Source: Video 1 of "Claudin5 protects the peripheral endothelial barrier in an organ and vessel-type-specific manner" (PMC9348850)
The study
The authors examine how the barrier formed by blood vessel endothelial cells differs between organs and vessel types in mice, and what the tight junction protein Claudin5 contributes to it.

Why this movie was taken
It is live imaging of the ear dermis of a sedated Cldn5(BAC)-GFP mouse, in which GFP is driven by the Cldn5 promoter. A 2000 kDa TRITC dextran, injected into the tail vein, labels the circulating blood. About 0.1 µl of histamine (10 ng/µl), an inflammatory agonist, is injected into the dermis through a very fine capillary needle. Single-photon microscopy (Leica SP8). One panel: the first 30 frames hold a still at t=0, with GFP in green and dextran in grey; the later frames show the dextran signal alone in pseudocolor, apparently dark blue/purple for low and yellow/white for high. The printed clock runs from 00:00 to 20:46, most likely min:s (the unit is not printed). Scale bar 50 µm.

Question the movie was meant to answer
After histamine, does the dextran distribution change, where and when, and how does this relate to the GFP pattern in the opening still?

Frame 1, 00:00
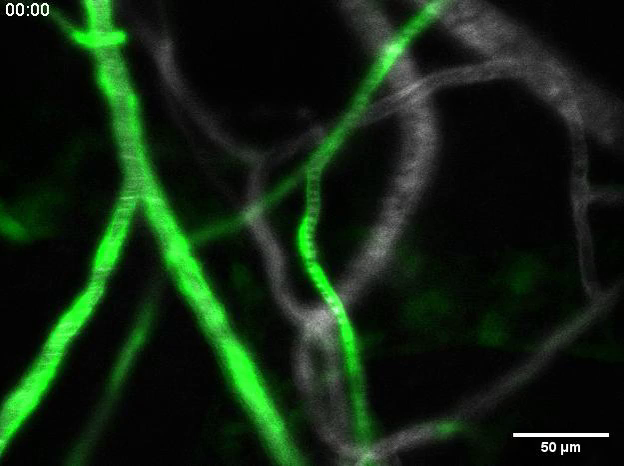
The ear dermis is supplied by a branching microcirculation in which arterioles feed capillaries that drain into venules. A single layer of endothelial cells lines each vessel, and junctions between them keep large plasma molecules inside. Claudin5 is one tight junction component, and GFP here reports its promoter activity, not the protein's amount or position.

Promoter activity differs sharply between vessels. It is strong, though uneven along the wall, in the straight, forking vessel, probably an arteriole. It is also strong in slender vessels, one of which, probably a post-arterial capillary, crosses the junction of the grey vessels and shows beaded dextran consistent with red cells passing in single file. The wider, curving vessels and several narrow ones joining them carry dextran but little detectable GFP; they are probably venules and the capillaries draining into them. Earlier work with this reporter found the same order: GFP in arterioles and post-arterial capillaries, none in venules [PMC6048163].

At t=0 the barrier looks intact, because the 2000 kDa dextran fills the lumens while the surrounding dermis stays dark. Faint GFP patches outside the sharp vessels may be out-of-focus vessels or tissue autofluorescence.

The experiment asks where this barrier gives way. In mouse ear, histamine acts through H1 receptors, disrupts venular junctions and leaks dextran around venules rather than arteries or capillaries [PMC4497677]. If that holds here, dextran should escape beside GFP-low vessels and spare GFP-high ones, including the capillary that crosses the venular junction.

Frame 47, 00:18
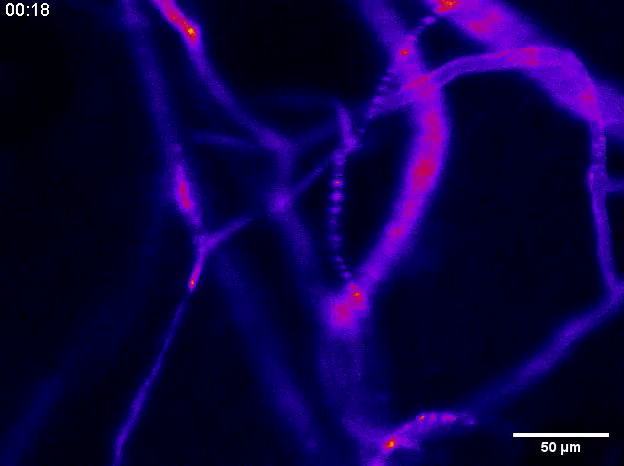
The barrier still holds at 18 s. The large dextran remains inside every vessel in view, and the dermis beside the GFP-low, probably venular, vessels is about as dark as at the start. That fits other work, in which histamine signalling needs tens of seconds to minutes to pull endothelial junctions apart, although the exact moment of injection is not marked here.

Between 2 s and 18 s the tissue shifted sideways and in depth, probably because the injected fluid deformed the dermis. The GFP-high arteriole fades to broad, blurred bands while slender vessels beside it sharpen, so its dimming mostly reflects lost focus; constriction or reduced filling cannot be excluded.

The new plane shows that the two faint GFP-positive segments flanking the arteriole meet in a fork beside it. The narrow GFP-positive capillary keeps its beaded dextran, consistent with plasma between red cells still passing in single file, so perfusion probably continues there.

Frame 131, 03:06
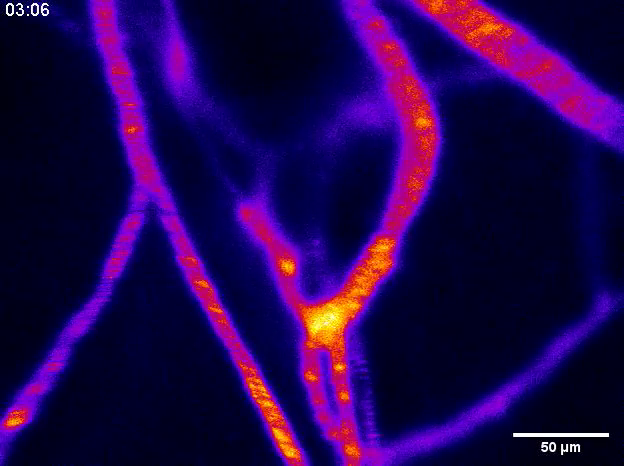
About three minutes in, the vessel walls still retain the 2000 kDa dextran. The dermis stays dark beside both the GFP-high arteriole and the GFP-low, probably venular, vessels. If histamine signalling has begun, it has not yet opened gaps large enough for visible escape at this depth.

The arteriole is sharp and filled again by 01:14, supporting lost focus as the main cause of its earlier fading. Its trunk measures about 12-13 µm at 00:02, 01:22 and 03:02, so it neither constricts nor clearly dilates. Streaks in its lumen suggest red cells still passing through plasma.

At 01:22 dextran signal roughly doubles in both vessel types within four seconds, which is too sudden and uniform for plasma and is probably a detection or focus change. What follows is selective: by 03:02 the GFP-low venular confluence has brightened about 1.4-fold while the arteriolar trunk is nearly unchanged. Slower flow, more plasma relative to red cells, early collection of dextran at the wall or a small focus difference could each contribute. From about 02:34 a bright spot also stays at a small bulge on the narrow limb joining the confluence; no plume spreads from it, so it is not yet clear evidence of leakage.

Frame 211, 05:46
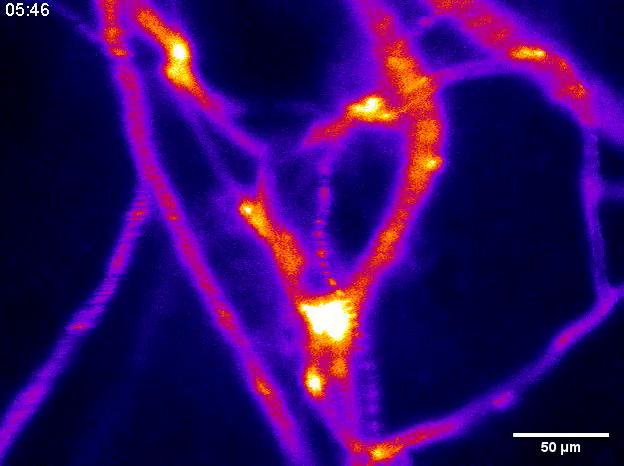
The venular side of the network is now probably leaking at discrete spots, though no broad plume has formed. Dextran builds up at the GFP-low confluence from 03:06 to 04:26 while focus is fairly steady and the GFP-high arteriole brightens little. A detector change cannot do this to one vessel type; plasma pooling, slower flow or dextran collecting at a leaking wall could each explain it.

After a dip at 04:54, probably defocus, the plane shifts by 05:14-05:18. It brings in connecting vessels with bright, irregular deposits at venular bends and a side-branch mouth. The same bends held only evenly filled or passing plasma when last seen in focus at about 02:10, so the deposits formed within those three minutes. Related work defines leakage sites as focal spots of concentrated extravascular dextran [PMC11638295], which these resemble, although here the vessel wall is not labelled. A faint, patchy haze now lies beside the confluence and its limb, reaching toward the arteriole. It may be early escape or out-of-focus light; the dermis farther away stays dark.

The arteriole shows no comparable deposits. Nor does the GFP-high capillary that crosses the confluence: it comes back into focus with its dextran still beaded, consistent with red cells passing in single file.

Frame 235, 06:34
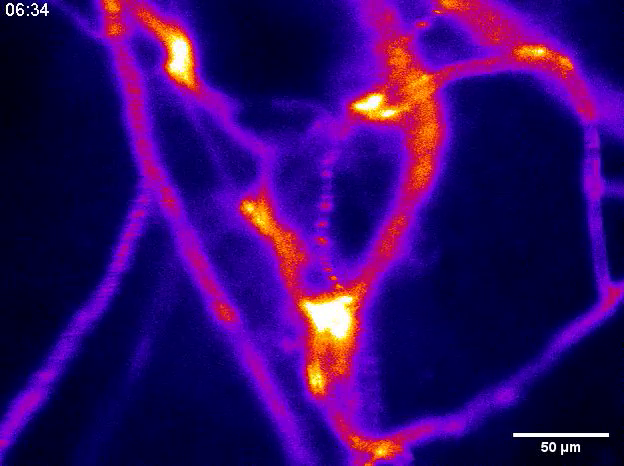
The leak has advanced little, but the venular deposits now look like fixed features of the network rather than passing plasma. Focus drifts to another depth around 06:02 and returns. The bright dextran at the GFP-low confluence stays put throughout, and the deposits at venular bends and side-branch junctions reappear in the same places, while the lumen pattern around them changes from frame to frame. Dextran is therefore probably held at or just outside the endothelium, perhaps by the basement membrane, though stagnant plasma remains possible.

Red cells probably still pass through the wide, curving tributary, where stripes cross the lumen around 06:02, and through the GFP-high capillary that crosses the confluence, where beads persist. This argues against general stasis.

A faint haze persists beside the confluence, with a small patch on its arteriole side by 06:26, either early escape or an out-of-focus vessel. The arteriole brightens only briefly during the focus shift and gains no lasting deposits; the farther dermis stays dark.

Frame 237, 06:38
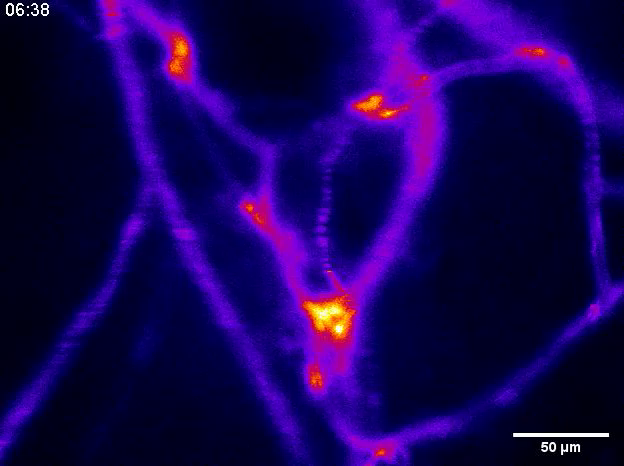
Nothing suggests that the vessels lost tracer in these four seconds. Dextran signal falls to a little over half in the GFP-high arteriole, the GFP-low venules, the capillaries and the surrounding haze, with no movement of the tissue, and a 2000 kDa tracer cannot clear from plasma that fast. A change in illumination or detection is the likely cause, so brightness from here on cannot be compared directly with earlier frames.

The dimming does show how the dextran is held. The venular lumens drop close to arteriolar brightness, whereas the confluence and side-branch deposits still stand out. No longer saturated, the confluence deposit resolves into uneven clumps, which fits dextran trapped in or beneath the wall better than evenly mixed plasma, though local stasis could also do this.

In the GFP-high capillary the beads have changed spacing, and a continuous bright segment now lies where it begins to cross the confluence, probably a plasma gap between passing red cells. No leak plume is visible.

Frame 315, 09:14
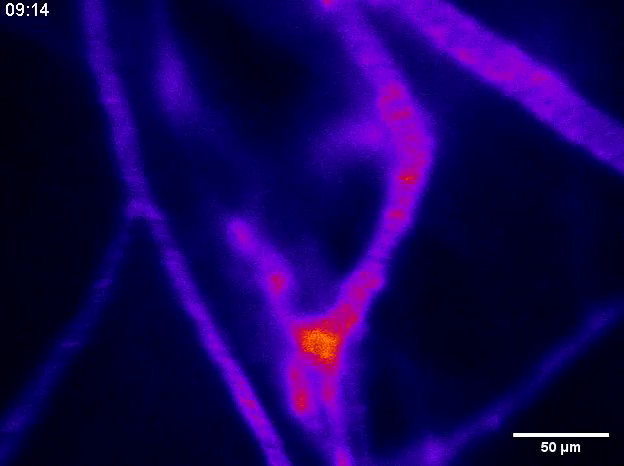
The venules still hold most of their dextran, and no definite leak plume forms. The vessels do not regain their former brightness after 06:38: the arteriole settles near two-thirds of its earlier level and stays there until about 08:54. That lasting, shared step confirms a changed detection level rather than tracer loss.

The GFP-low confluence stays brightest in every plane, and its clumps surround a darker core around 06:54-07:30. That fits dextran held along the wall or in plasma around slow or adherent blood cells, so trapping beneath the endothelium remains unproven. Deposits become more conspicuous in the paired limbs joining the confluence by 07:54-08:22, but the focal plane shifts then too.

The arteriole's streaks change from frame to frame, as expected for flowing blood, and its trunk stays near 12-13 µm. The GFP-high capillary beside the limbs keeps beaded dextran, suggesting continued single-file red cell passage and no leak of its own. Faint haze lingers between the venular tributary and arteriole, possibly early escape or out-of-focus signal, while the farther dermis stays dark.

By 09:14 the plane has shifted and both vessel types have dimmed, so the fading deposits do not show clearance or barrier recovery.

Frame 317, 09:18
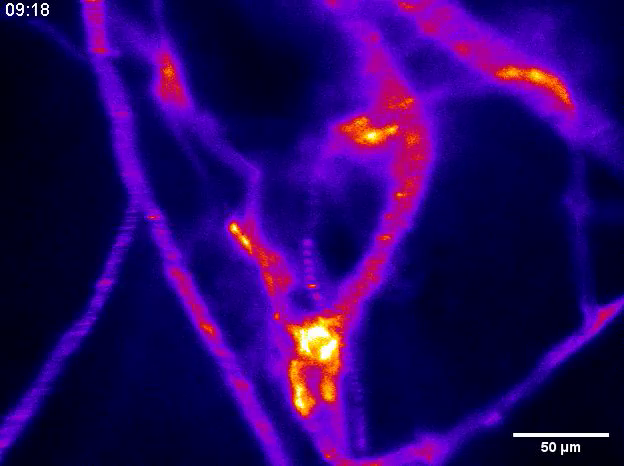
The venular side still holds its dextran deposits, so their fading at 09:14 was not clearance or barrier recovery. They return within four seconds, as slender capillaries and a thin connecting vessel also sharpen, so a focus shift explains this better than sudden leakage.

This plane shows accumulation at several separate sites: the confluence and its paired limbs, a side-branch mouth on the curving tributary, and a streak along one edge of the wide, probably venular, vessel. The irregular, edge-hugging shapes fit dextran that has crossed loosened junctions and been held beneath the endothelium, although plasma caught around slow or adherent blood cells remains possible. Similar patches lie in the narrow limb feeding the confluence and in the narrow vessel near the arteriole's trunk. Both carried little or no GFP of their own in the opening still, so every deposit in view sits on a GFP-low vessel.

The GFP-high arteriole brightens modestly with the refocusing, with only small streaks. Beads in the GFP-high capillary crossing the confluence are consistent with single-file red cells. Haze around the side branch could be early escape or out-of-focus signal; no clear plume reaches the farther dermis.

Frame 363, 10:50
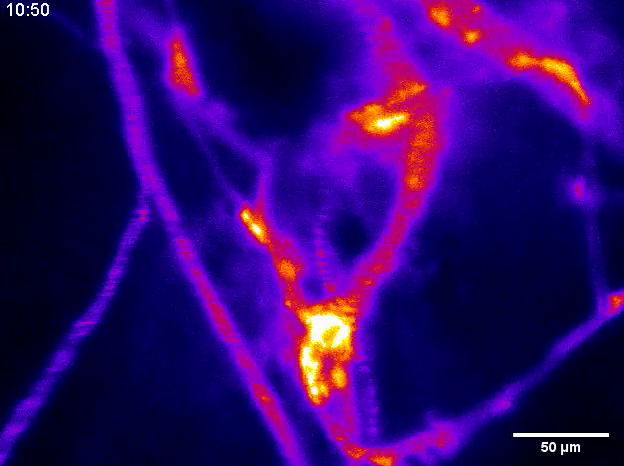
The GFP-low venules are now probably leaking into the dermis as well as accumulating dextran. When a plane similar to that at 09:18 returns at 10:50, the confluence and one of its paired limbs are brighter and more filled in, and extra deposits lie in the wide, probably venular, vessel. A soft haze has also appeared in the dermis between that vessel and the curving tributary, where the signal rises nearly twofold. The arteriole brightens only about a tenth and the dermis beyond it not at all, so detection alone is an unlikely cause.

The deposits keep their places, and the confluence clumps still surround a dark core. This favours dextran held at or beneath the wall, perhaps around an adherent blood cell, over passing plasma. A new spot marks a branch point on a GFP-low capillary at the far edge of this territory, probably a separate leakage site.

In between, focus drifts to another depth, so the fading there is not clearance. That layer shows forked capillaries with broken dextran segments, consistent with red cells separated by plasma, and no obvious halo. The GFP-low vessel near the arteriole's trunk carries its deposit into it.

Haze around the side branch also looks somewhat broader.

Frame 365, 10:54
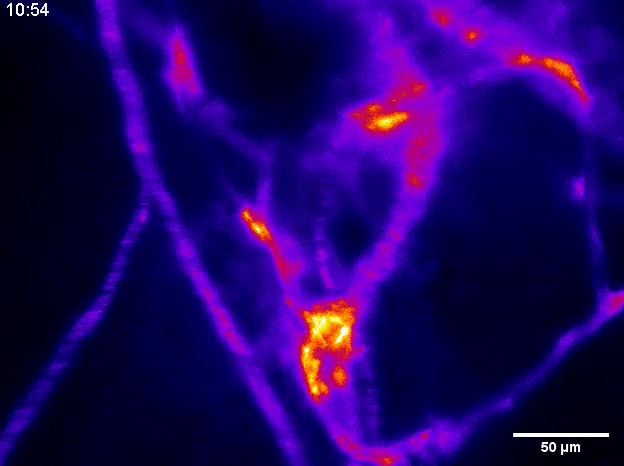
The vessels probably neither lose tracer nor regain barrier function in these four seconds. Dextran signal drops together, by about a quarter, in the GFP-high arteriole, the GFP-low venules, the capillaries and the haze, much as at 06:38. Clearance of a 2000 kDa tracer could not be this fast or this uniform, so a detection change is the likelier cause.

The deposits keep their places at the confluence, its narrow limb, the side-branch mouth and the edge of the wide, probably venular, vessel. They stand out more as the tributary lumen dims toward arteriolar brightness, which again favours dextran held at or beneath the wall over freely flowing plasma. With saturation relieved, the confluence shows clumps with bright edges around a darker centre, so a cell or pillar of tissue excluding tracer there remains possible.

The GFP-high capillary crossing the confluence changes from closely spaced stripes to a more continuous segment, consistent with ongoing red cell passage. The side-branch haze and the cloud between the venules dim with everything else but persist.

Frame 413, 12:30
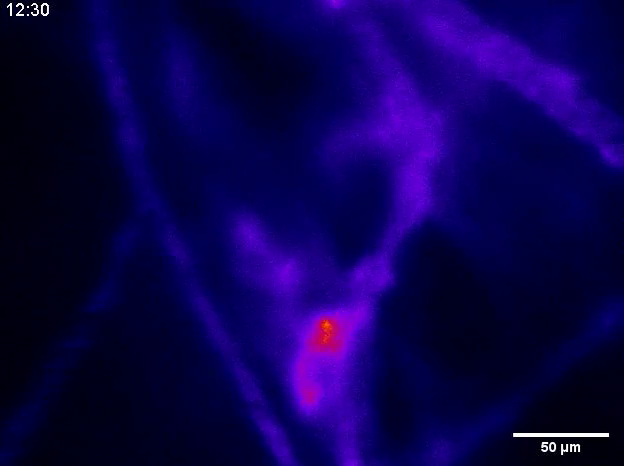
The venular barrier probably remains loosened at discrete spots, and tracer goes on seeping from this territory. From 10:54 to 12:06 the haze in the dermis between the curving tributary and the wide venule brightens by roughly 40% although the arteriole dims slightly. A rise opposite to the plasma signal is hard to explain by detection, though focus shifts contribute. From 10:54 to 11:26 the deposits keep their places and shapes while the brightest segment in the arteriole changes position, as expected for plasma moving between red cells.

By 11:42 the focus has moved to a layer where the wide venule and curving tributary appear as more evenly filled lumens. The edge streak and side-branch clumps largely drop out, so they probably sit to one side of the lumen or at branch mouths, which supports trapping in or under the wall. The confluence stays brightest in both layers, so its accumulation probably extends through depth. Stripes in the GFP-high capillary beside it suggest continued single-file flow.

By 12:30 arteriole, venules and deposits have all dimmed and blurred, so this is not clearance or resealing. The arteriole still shows no lasting deposits.

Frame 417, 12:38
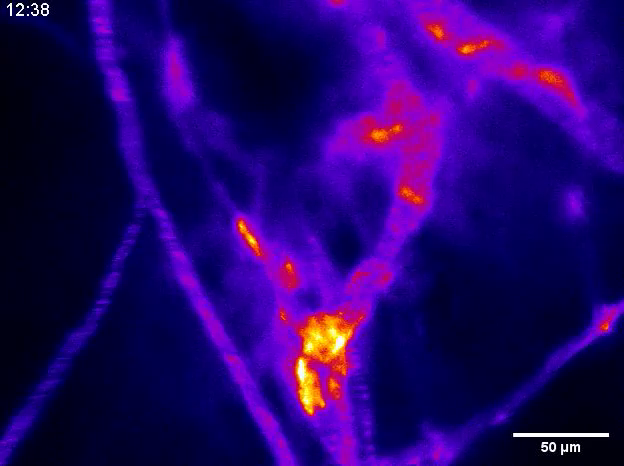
The venular deposits survived the blurring at 12:30, so the barrier has not visibly resealed there. Within eight seconds they return at their old sites, too fast for fresh leakage and best explained by refocusing. The confluence and its limbs sharpen first, followed by the side-branch mouth and the streaks in the wide, probably venular, vessel. The deposits therefore lie at different depths, which supports dextran held locally in or beneath the wall, though plasma caught around slow blood cells remains possible.

The elongated deposit in the narrow GFP-low limb lies where two slender vessels meet it. This could be where capillaries join a postcapillary venule, a segment long regarded as a main site of leakage [PMC6048163].

Haze surrounds the confluence, this limb and the side branch, and fills part of the dermis between the curving tributary and the wide venule, probably escaped dextran with some out-of-focus light. The GFP-high arteriole and its branch show stripes and only modest bright segments, consistent with passing red cells and plasma; the dermis on their far side stays dark.

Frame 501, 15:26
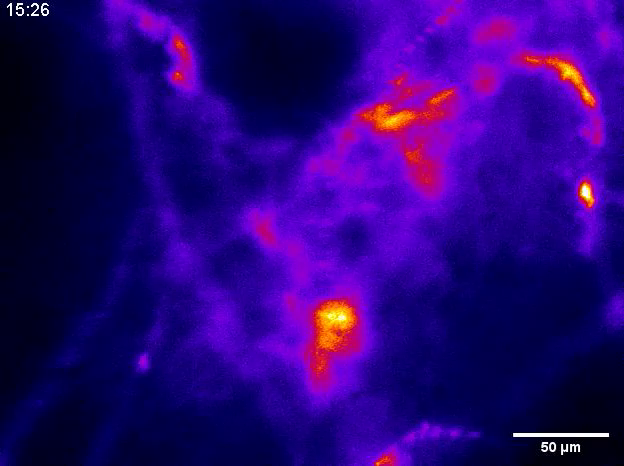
The venular leak is now unmistakable, with dextran clouding the surrounding dermis as well as collecting at the walls. Between 12:38 and 14:30, with focus and arteriolar brightness fairly steady, the GFP-low confluence and its narrow limb brighten further. The cloud between the side-branch tributary and the wide, probably venular, vessel gains about half again, growing gradually over minutes as expected for a large tracer spreading through matrix.

The plane shifts by 14:58 and further by 15:26, so the dimmer deposits and faded arteriole do not show clearance or constriction. In this layer, newly sharp beaded capillaries lie near diffuse dextran that fills the venular territory around dark, rounded gaps, perhaps cells or matrix excluding tracer. Some out-of-focus light must contribute. The haze falls off from the venules toward the arteriole and passes beyond its nearer branch into the wedge of dermis between the two branches, while the dermis outside the farther branch stays dark. That gradient points to the venules as the source.

The confluence forms a clear ring around a dark core at 14:02-14:58. The core is about 7 µm across at 14:50-14:58, the size of a single cell, though a pillar of tissue between limbs would look alike.

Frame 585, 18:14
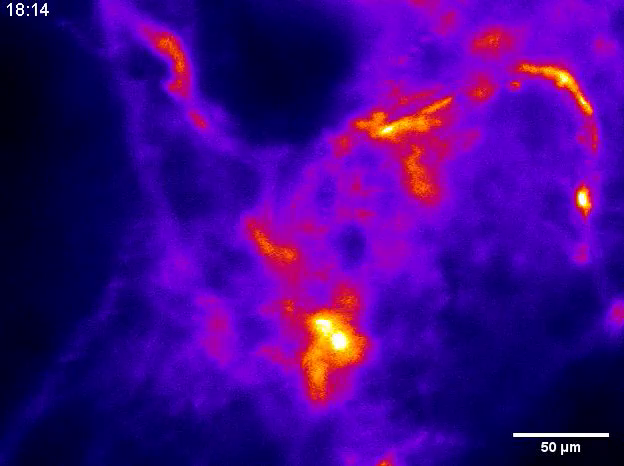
The venular leak has widened, with tracer spreading farther into the dermis. The 15:26 and 18:14 planes nearly match, and over that interval dextran brightens around the GFP-low confluence and its limbs. It also extends as a patchy haze into formerly darker dermis on the side away from the arteriole, where the signal rises by about half. A second closely matched layer, at 16:22 and 17:46, shows the same trend more weakly, so focus alone is an unlikely cause. Uneven spread over minutes fits a 2000 kDa tracer moving slowly through matrix.

The confluence is a sharp ring around a dark core of about 7-9 µm at 16:10-16:22, then fills with saturated signal by 16:46. Its core may be covered by new dextran or by a small focus change.

The GFP-high arteriole refocuses at 16:22, sharp and continuous, so it had not closed. Its bright segments shift between frames, as flowing plasma would, and no clear wall deposits form. Haze thickens in the wedge between its branches, and a clump lies alongside the nearer branch, brightest out of the arteriole's own plane. Both are most simply spread from the venules, though arteriolar leakage there cannot be excluded.

One dark gap is probably tissue between joining venular limbs. The large, sharply bounded dark area still excludes tracer; it could be a hair follicle.

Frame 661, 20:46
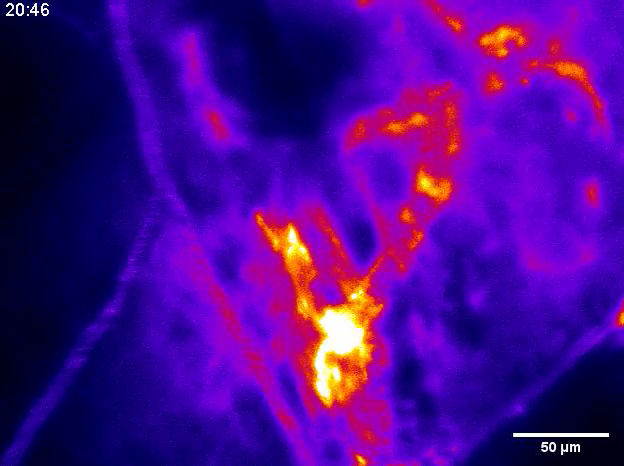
By the end, dextran escape remains concentrated around the GFP-low venules, while the GFP-high arteriole is largely spared. Spread has slowed rather than stopped. Between the similar 18:14 and 19:30 planes the venular cloud holds level and only the haze around the arteriolar fork thickens slightly. From 19:58 to 20:46, in one steady plane, little changes; yet that plane is hazier than its nearest earlier match, 17:46, especially in the dermis away from the arteriole. Focus moves to another layer after 18:14 and returns to the arteriolar plane by 19:58, so the confluence's abrupt brightening is not a new burst of leakage.

In that plane, clumped dextran follows the confluence and its joining limbs, far brighter than the plasma in the arteriole. Circulating plasma should carry similar tracer concentrations in both, so this favours dextran accumulated at or beneath venular walls, although vessel thickness, red cell content and trapped plasma could contribute. Patchy haze fills the venular territory and the arteriolar fork, while the dermis outside the farther branch stays dark.

The arteriole remains slender and continuous, without clear wall deposits, though haze partly veils its nearer branch. The GFP-high capillary now runs through bright haze, so its own barrier can no longer be judged. Leakage therefore tracks low Cldn5 promoter activity, but this correlation does not show that Claudin5 itself protects the arteriole.

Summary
Arterioles feed capillaries that drain into venules, and endothelial junctions keep the 2000 kDa dextran in plasma. At 00:00 this barrier looks intact: dextran fills the lumens and the dermis is dark. Cldn5 promoter activity is strong in the probable arteriole and in slender branches, one of which crosses the venular confluence, but little is detectable in the probable venules. This order matches earlier work with the reporter [PMC6048163]. In mouse ear, histamine acts through H1 receptors and leaks dextran mainly around venules [PMC4497677].

The dermis stays dark through about 03:06. Dextran brightens selectively at the venular confluence by then and more by 04:26. Deposits at other venular bends and branch mouths form between about 02:10 and 05:14. They keep their places at 06:34, 09:18 and 12:38, so dextran is probably held at or beneath the wall. A cloud in the dermis between the venules is detectable from about 09:18-10:50, is plain by 14:30 and widens to about 18:14; later spread is slow. At 20:46 dextran remains concentrated around the venules. The arteriole stays continuous, about 12-13 µm wide wherever it could be measured in focus, without clear wall deposits. Red cell stripes suggest continued flow. Detection changes at 06:38 and 10:54, probably also at 01:22, and frequent focus shifts limit intensity comparisons and exact onset times.

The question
Partly answered. Dextran does redistribute: focal deposits appear along GFP-low vessels by about 05:14, and diffuse signal spreads through their territory from about 09:18-10:50 onward. Comparing 02:10 with 05:18, and 09:18 with 10:50, 14:30 and 20:46, shows this best. The GFP-high arteriole gains no clear deposits, and the GFP-high capillary crossing the leaking confluence keeps its beaded column without deposits until about 14:30, after which haze hides it. Haze passes into the arteriolar fork late, falling off with distance from the venules, and the dermis outside the farther branch stays largely dark. Leakage therefore tracks low Cldn5 promoter activity. The movie does not show that Claudin5 protects the arteriole, because vessel types also differ in receptors, pressure and other junction proteins. In the companion movie, histamine causes far more dextran escape in a Cldn5 iECKO ear than in the control ear, which supports a barrier role for Claudin5. However, that movie has no GFP to assign vessel types. Neither movie includes a vehicle injection, so needle or fluid effects cannot be excluded, and GFP was shown only at the start.

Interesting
1. GFP-low vessels do not all leak alike. Deposits cluster at the confluence, branch mouths and a few capillary branch points, while the long, slender, mostly GFP-low vessel near the scale bar shows few along its length (09:18, 20:46). Low promoter activity may permit leakage without being sufficient for it. Moderately sure; distance from the needle could matter. Test by mapping H1 receptor, VE-cadherin and Claudin5 protein in the same vessels, with uniform histamine delivery.

2. Deposits precede the broad cloud by about four minutes or more. Endothelium and basement membrane may act as successive barriers. Moderately unsure, because early haze, focus shifts and the lowered detection after 06:38 blur the sequence. Test with fast z-stacks, labelled endothelium and collagen IV, and dextrans of several sizes.

3. The confluence deposit surrounds a dark core (06:54-09:46, and most sharply 14:02-16:22), about 7-9 µm across when clearest. An adherent leukocyte or perivascular cell could exclude tracer there. Low confidence; tissue between limbs or uneven trapping could look alike. Test by labelling leukocytes, platelets and pericytes during imaging.

